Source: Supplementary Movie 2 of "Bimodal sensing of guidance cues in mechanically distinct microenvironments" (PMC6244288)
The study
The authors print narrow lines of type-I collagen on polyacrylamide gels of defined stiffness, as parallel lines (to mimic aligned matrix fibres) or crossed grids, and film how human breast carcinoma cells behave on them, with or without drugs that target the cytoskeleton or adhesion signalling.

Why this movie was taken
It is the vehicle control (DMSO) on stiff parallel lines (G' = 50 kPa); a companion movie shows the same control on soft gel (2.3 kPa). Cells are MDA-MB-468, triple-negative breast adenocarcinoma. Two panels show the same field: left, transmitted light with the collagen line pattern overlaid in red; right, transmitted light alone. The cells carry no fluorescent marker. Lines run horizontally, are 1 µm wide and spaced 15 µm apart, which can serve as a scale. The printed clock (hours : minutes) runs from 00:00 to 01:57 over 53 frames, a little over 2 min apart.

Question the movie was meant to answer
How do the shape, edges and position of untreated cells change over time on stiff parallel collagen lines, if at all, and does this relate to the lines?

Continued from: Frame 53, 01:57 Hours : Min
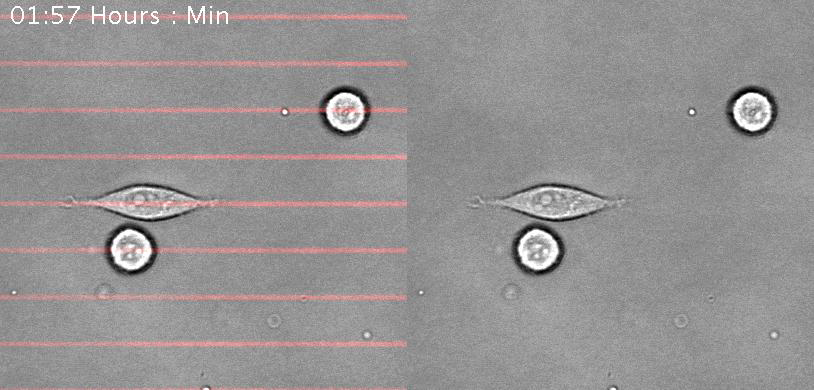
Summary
Collagen lines give these carcinoma cells narrow strips to grip, probably through integrins. Actin likely extends protrusions there, while myosin tension draws the body between anchored ends. The upper cell of the touching pair shows this best. It is a sphere about 14 µm across at 00:00, lemon-shaped by 00:13 and about 30 µm long at 00:47. It peaks near 40 µm around 01:19, then loses some body length by 01:57 while still spanning about 50 µm. It first spreads almost in place, its centre shifting only about 3 µm up to 01:34. Then its nucleus travels about 8.5 µm in one direction along the line by 01:57.

The isolated cell stretches between two ends until one gives way at 01:25–01:30. It then rounds abruptly at 01:34–01:37 and does not re-spread. The partner comes away from its neighbour at about 01:05–01:12, returns to it by 01:23, parts again at 01:41 and returns by 01:52. It stays round near its line while other round cells drift past. Attachment therefore allows one-axis spreading, but spreading can fail.

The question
The movie answers this partly. Shape clearly relates to the lines: both cells that spread elongated only along their collagen (00:13, 00:47), with smooth flanks and active protrusions at the two ends. The tufts splay and loop over bare gel, but lasting extension follows collagen. Elongation is neither universal nor permanent, since the partner never spreads and the isolated cell rounds up (01:37, 01:57).

Position also relates to the lines, but only late. The spread cell hardly moves until 01:34, then runs along its line at roughly 22 µm per hour until the movie ends, so persistence beyond 23 minutes is unknown. The isolated cell's main displacement, also along its line, accompanies release of one end and rounding. With three attached cells in one field, stiffness dependence cannot be judged.

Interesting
First, the spread cell changes from balanced spreading to one-way movement at 01:34–01:37. This could be a spontaneous switch, as described for MDA-MB-231 cells on narrow lanes (PMC11062138), or a response to disturbance, because its far process shortened in the same interval in which loose cells arrived and the isolated cell rounded. I am confident of the movement, not of the trigger. Longer filming without floating cells, with paxillin and traction reporters, would separate these. Earlier, end tufts collapsed without body recoil (00:36, 01:43), so load-bearing adhesions may sit at the tapered body ends; laser cutting of a tuft or a body end would test that.

Second, the isolated cell rounds within minutes (01:34–01:37), after one end had already slipped. This could be adhesion failure under tension or mitotic entry. The earlier slip, the shortening strands (01:39) and the persistence of nucleolus-like spots favour failure. In HeLa cells, partial de-adhesion alone can drive actomyosin-dependent rounding (PMC10165398). In the companion soft-gel control, an isolated spindle also loses one end and rounds within about six minutes, near its clock time 04:20, so such collapse is not unique to the stiff gel. The smooth sphere at 01:57 leaves mitosis open, so confidence is moderate at best. Longer filming with DNA and cell-cycle reporters would distinguish them.

Third, the partner stays near its collagen for two hours without spreading, though it yields by a few micrometres along and across its line. Weak adhesion may be separable from spreading, perhaps because of integrin level, cell-cycle stage or poor viability. I am fairly sure of the behaviour, not its cause. Controlled flow, integrin staining or blocking, and a viability dye would test these explanations.

